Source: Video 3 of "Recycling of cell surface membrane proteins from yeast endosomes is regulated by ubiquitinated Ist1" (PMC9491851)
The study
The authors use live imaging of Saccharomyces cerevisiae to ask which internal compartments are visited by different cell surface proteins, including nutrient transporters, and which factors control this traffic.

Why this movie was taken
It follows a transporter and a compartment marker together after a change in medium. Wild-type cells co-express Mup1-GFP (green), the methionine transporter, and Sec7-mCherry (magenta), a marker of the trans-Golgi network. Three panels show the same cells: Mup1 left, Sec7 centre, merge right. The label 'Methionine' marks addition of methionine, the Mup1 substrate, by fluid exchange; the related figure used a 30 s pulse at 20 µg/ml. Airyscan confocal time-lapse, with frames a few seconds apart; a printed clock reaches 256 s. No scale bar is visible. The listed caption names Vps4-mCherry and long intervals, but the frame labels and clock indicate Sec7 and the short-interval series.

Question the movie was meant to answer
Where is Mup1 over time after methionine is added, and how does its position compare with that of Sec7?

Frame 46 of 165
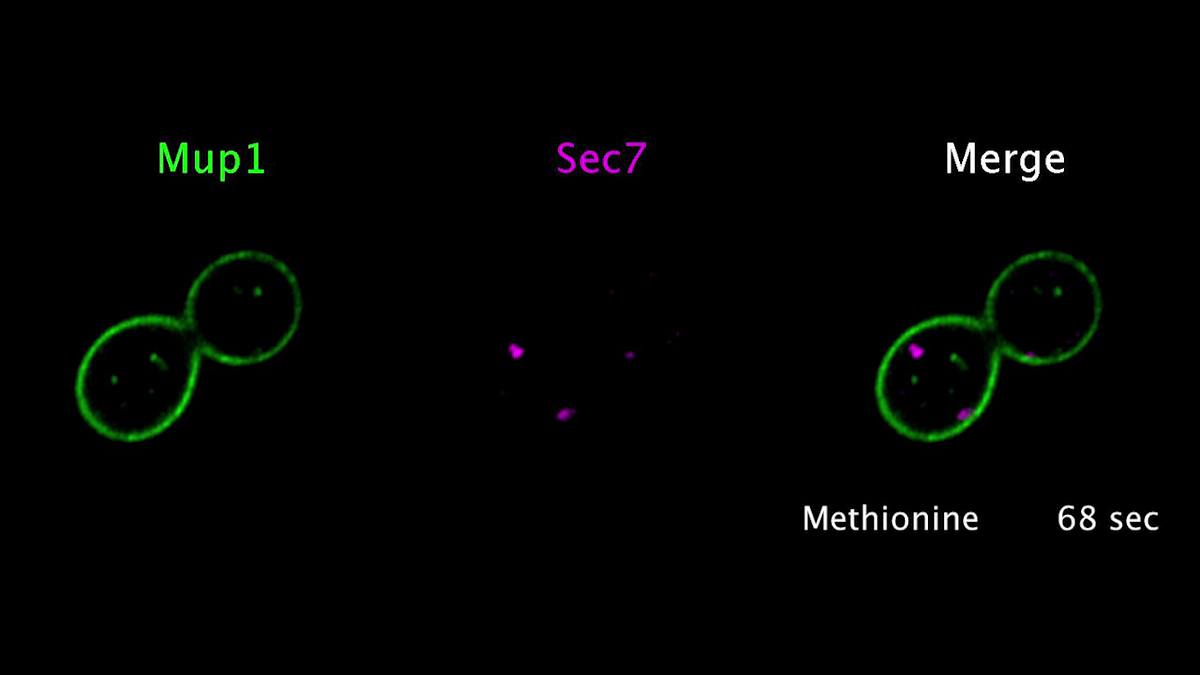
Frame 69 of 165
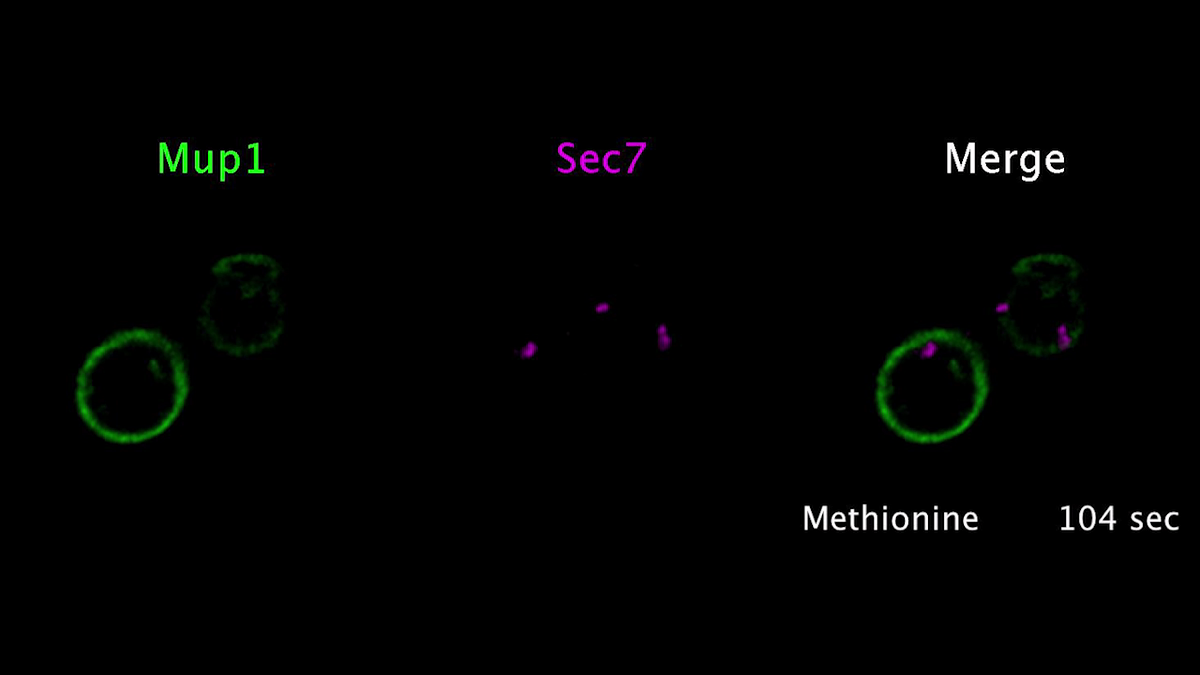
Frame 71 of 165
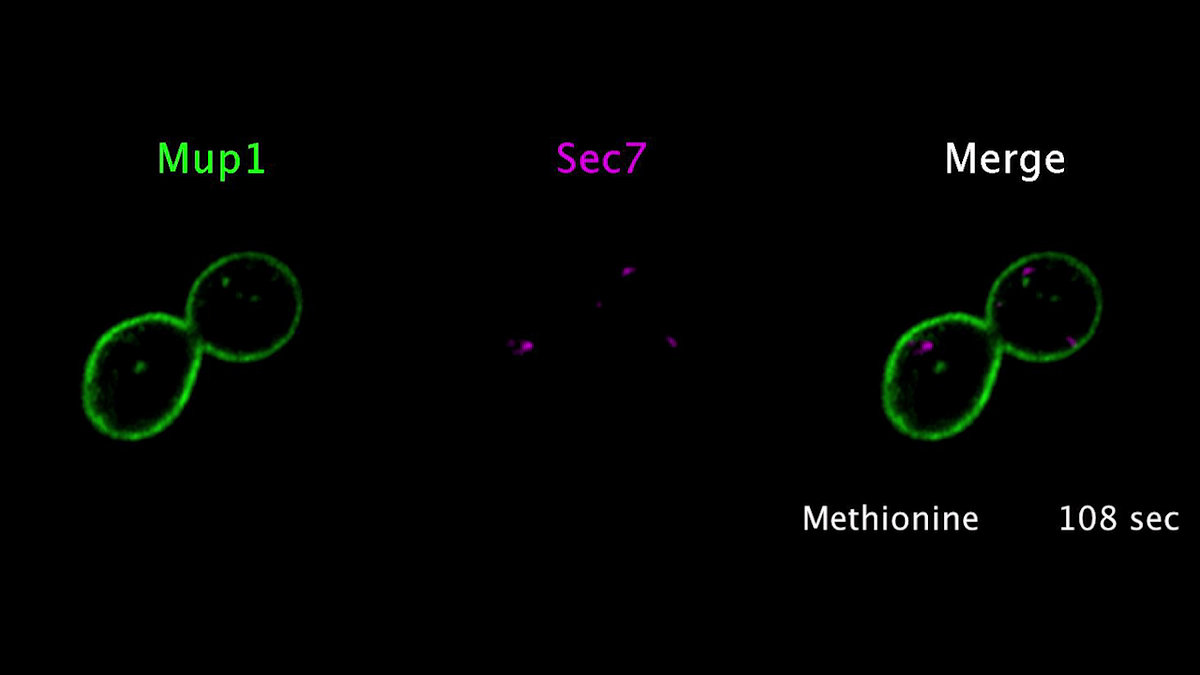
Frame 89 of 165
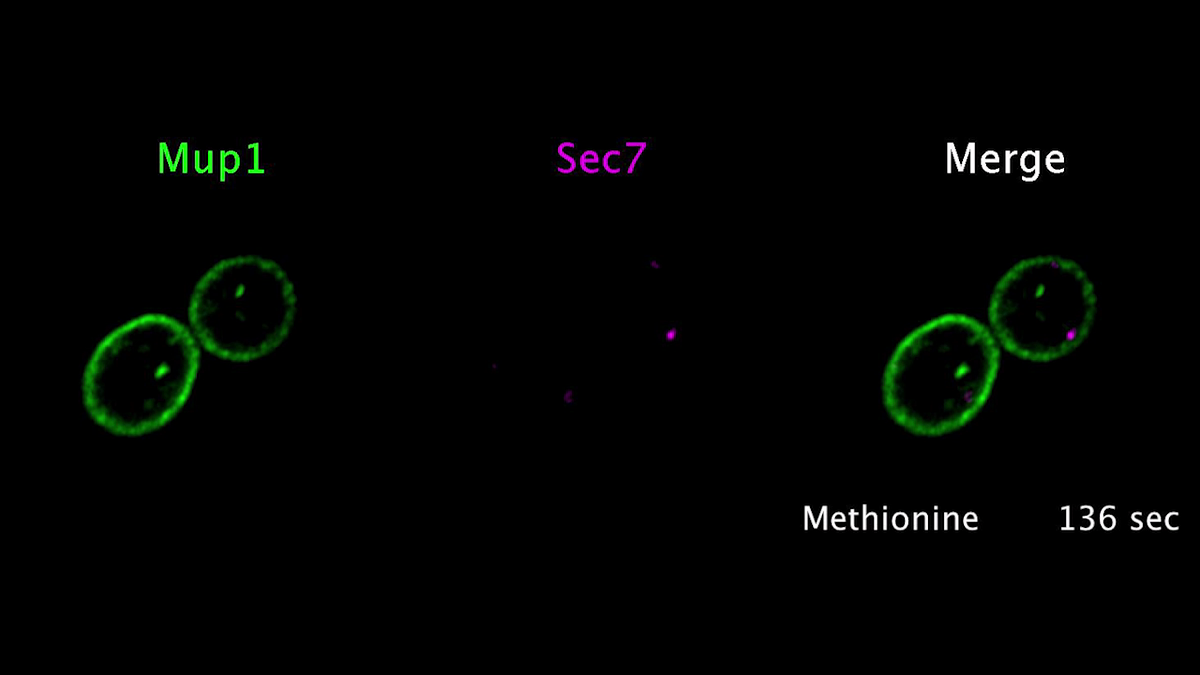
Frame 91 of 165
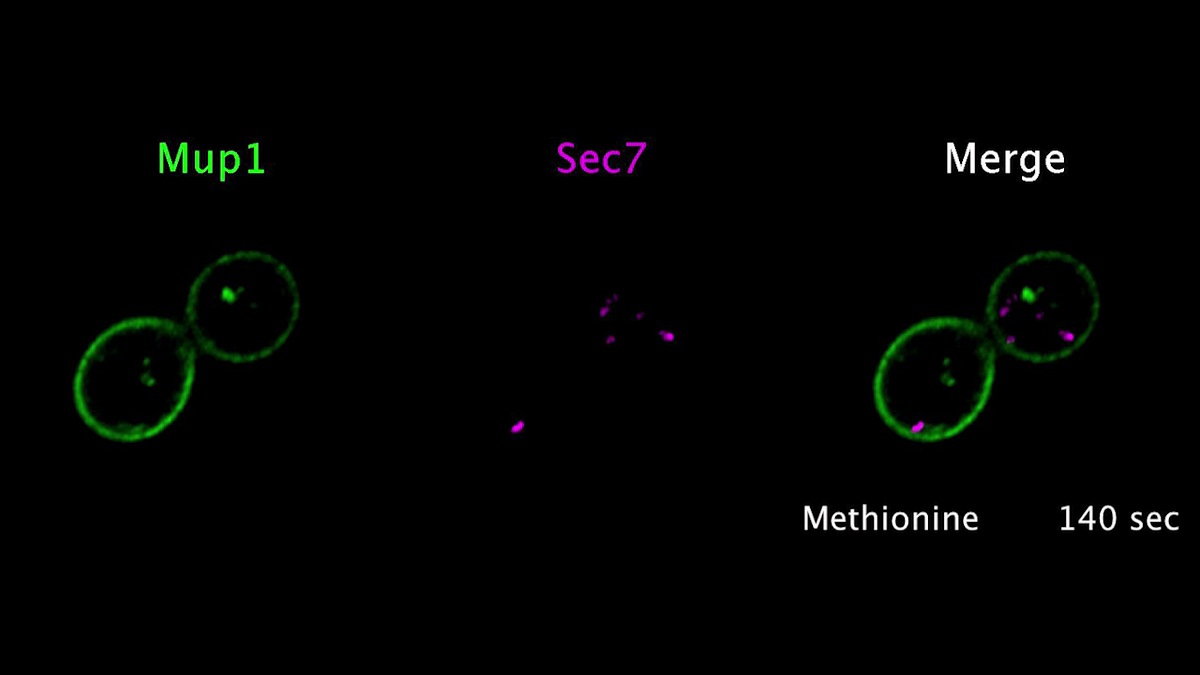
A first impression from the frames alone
The cargo-rich Mup1 compartments stay free of detectable Sec7 while they gain Mup1. Seen: from 36 s on, bright Mup1 puncta brighten, lengthen and regroup without acquiring Sec7. This holds when both markers are strong in both cells (156 s) and when a Sec7 element sits close by (84, 168, 248 s). The notes' count puts overlap at about 1-2%, no more than with a rotated Sec7 pattern. Established knowledge: the Sec7 trans-Golgi has been proposed as yeast's first endosome. Inference: most internalised Mup1 accumulates in an endosome distinct from the Sec7 stage. The movie shows where cargo accumulates; it cannot exclude a short passage through Sec7 membrane before that.

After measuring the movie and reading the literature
Internalised methionine transporter collects outside the trans-Golgi
After methionine is added, the yeast transporter Mup1 gathers in bright internal spots that almost never carry the trans-Golgi marker Sec7 (1 of 201 spot sightings in two cells); this is the result the movie was made to show, and the paper plots it.

When methionine reaches yeast, its transporter Mup1 leaves the surface. The question is whether it collects first in Sec7-marked trans-Golgi membrane or in a separate endosome. The first reader said the bright Mup1 compartments stay free of Sec7 as they gain cargo. That is correct, and it is the result the movie was published to show.

Three tests were unavailable: simultaneous whole-cell imaging, a Vps4 or Tlg2 marker in these cells, and Sec7 inactivation. The identity of these puncta and their route are therefore inferred.

What is seen, in two cells: from frame 28, 1 of 201 puncta sightings was more than a quarter Sec7-positive, against 1.1% for the same shapes moved to depth-matched positions; none of 128 bright ones was. Halving the Sec7 threshold gave 2 of 201, and lowering both thresholds 3 of 220. Meanwhile median area rose from 38 to 91 pixels and median peak from 111 to 178.

The same method does find overlap where it exists. In the Vps4 movies, 53 of 146 (V2) and 14 of 28 (V4) Mup1 puncta were positive, against 1-2% by chance. The other Sec7 movie, V5, gave 0 of 53, with 6.2% expected. The identity of each movie was read from on-screen labels, because the listed captions are displaced.

Several results limit the claim. Chance overlap is so low that the movie shows no association rather than exclusion; even in Sec7-rich slices, 0 of 90 compares with only 1.7 expected. Sec7 area falls from 559 to 120 pixels, so the brightest late puncta meet little Sec7. Small or dim puncta did overlap at frames 1, 14 and 136. In frames 11-26 one of only three scorable puncta overlapped, so a brief early passage through Sec7 membrane is not excluded. Many Mup1 puncta in V2 were not Vps4-positive either.

The source paper states the result and plots it in Fig. 1I and Fig. 3A-F, and Fig. 4G shows Mup1 apart from Sec7 in ist1-deleted cells. Snc1 and Snc2 do overlap Sec7 (Fig. 1F), so the marker works. The authors discuss residual overlap near the surface, and a reviewer asked whether it was a faster pool. Earlier, PMC5665648 showed Mup1 reaching Vps4 carriers after methionine. PMC10361720 describes a separate early compartment in the trans-Golgi network, likely distinct from the Vps4 endosome.

Conclusion: the observation is confirmed and its cautious interpretation supported, at about 93%, mainly because the paper's population data agree. Nothing new remains beyond the untested early window.

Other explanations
1. Overlap missed through dim or bleached Sec7, non-simultaneous channels or single slices. For: whole-panel Sec7 area falls from 559 to 120 px. Against: 0 of 45 in frames 29-66, when Sec7 is still plentiful; 0 of 90 in Sec7-rich slices; lower thresholds give 2 of 201 and 3 of 220; Vps4 overlap is found easily by the same method. About 4% as the main cause.
2. A brief passage through Sec7 membrane before the bright stage. For: 1 of 3 scorable puncta in frames 11-26 overlaps, and a reviewer suggested a faster pool. Against: one dim 18-px object, and the authors attribute peripheral overlap to surface Mup1. Not excluded; about 10% for a substantial share of cargo. Compatible with the best explanation.
3. A trans-Golgi-associated Tlg2 compartment lacking Sec7. For: PMC10361720 describes an early/sorting sub-compartment. Against: Mup1 overlaps Vps4 within minutes, and that paper considers its compartment likely distinct from the Vps4 endosome. About 3% for the bright puncta; a Tlg2 marker would be needed and no movie has one.

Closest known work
PMC9491851 (source, opened by passages): the same finding from the same experiment, with quantification. Nothing is left as new.
PMC5665648 (opened by passages): nearest independent result. Mup1-eGFP with Vps4-mCherry after methionine, partial overlap at 5 min and extensive later. Same cargo and destination; no Sec7 comparison with Mup1 appeared in the passages returned.
PMC10361720 (opened by passages): an early/sorting sub-compartment marked by Tlg2 within the trans-Golgi network; it cites the source for direct recycling from the Vps4 endosome. No Mup1 experiment appeared in the passages returned.
PMC6858330 (opened by passages): Sec7 and endosomal (Hse1) markers used to tell compartments apart; different cargo (alpha-factor).
PMC9584625 (linked from the source, titled 'A second chance at yeast early endosomes'): could not be opened.

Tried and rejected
First segmentation lost all frames after 106 and most Vps4 puncta, so its positive control failed and its numbers are not used. A second also failed; the third was checked by overlay. One run ended in a code error. The merge panel was not used for overlap, to avoid colour mixing. Surface-adjacent puncta were excluded, so Sec7 overlap at the surface was not scored. My first draft called the Sec7 fall six-fold from an average over only three puncta; the direct whole-panel measurement is 559 to 120 px, about 4.7-fold.

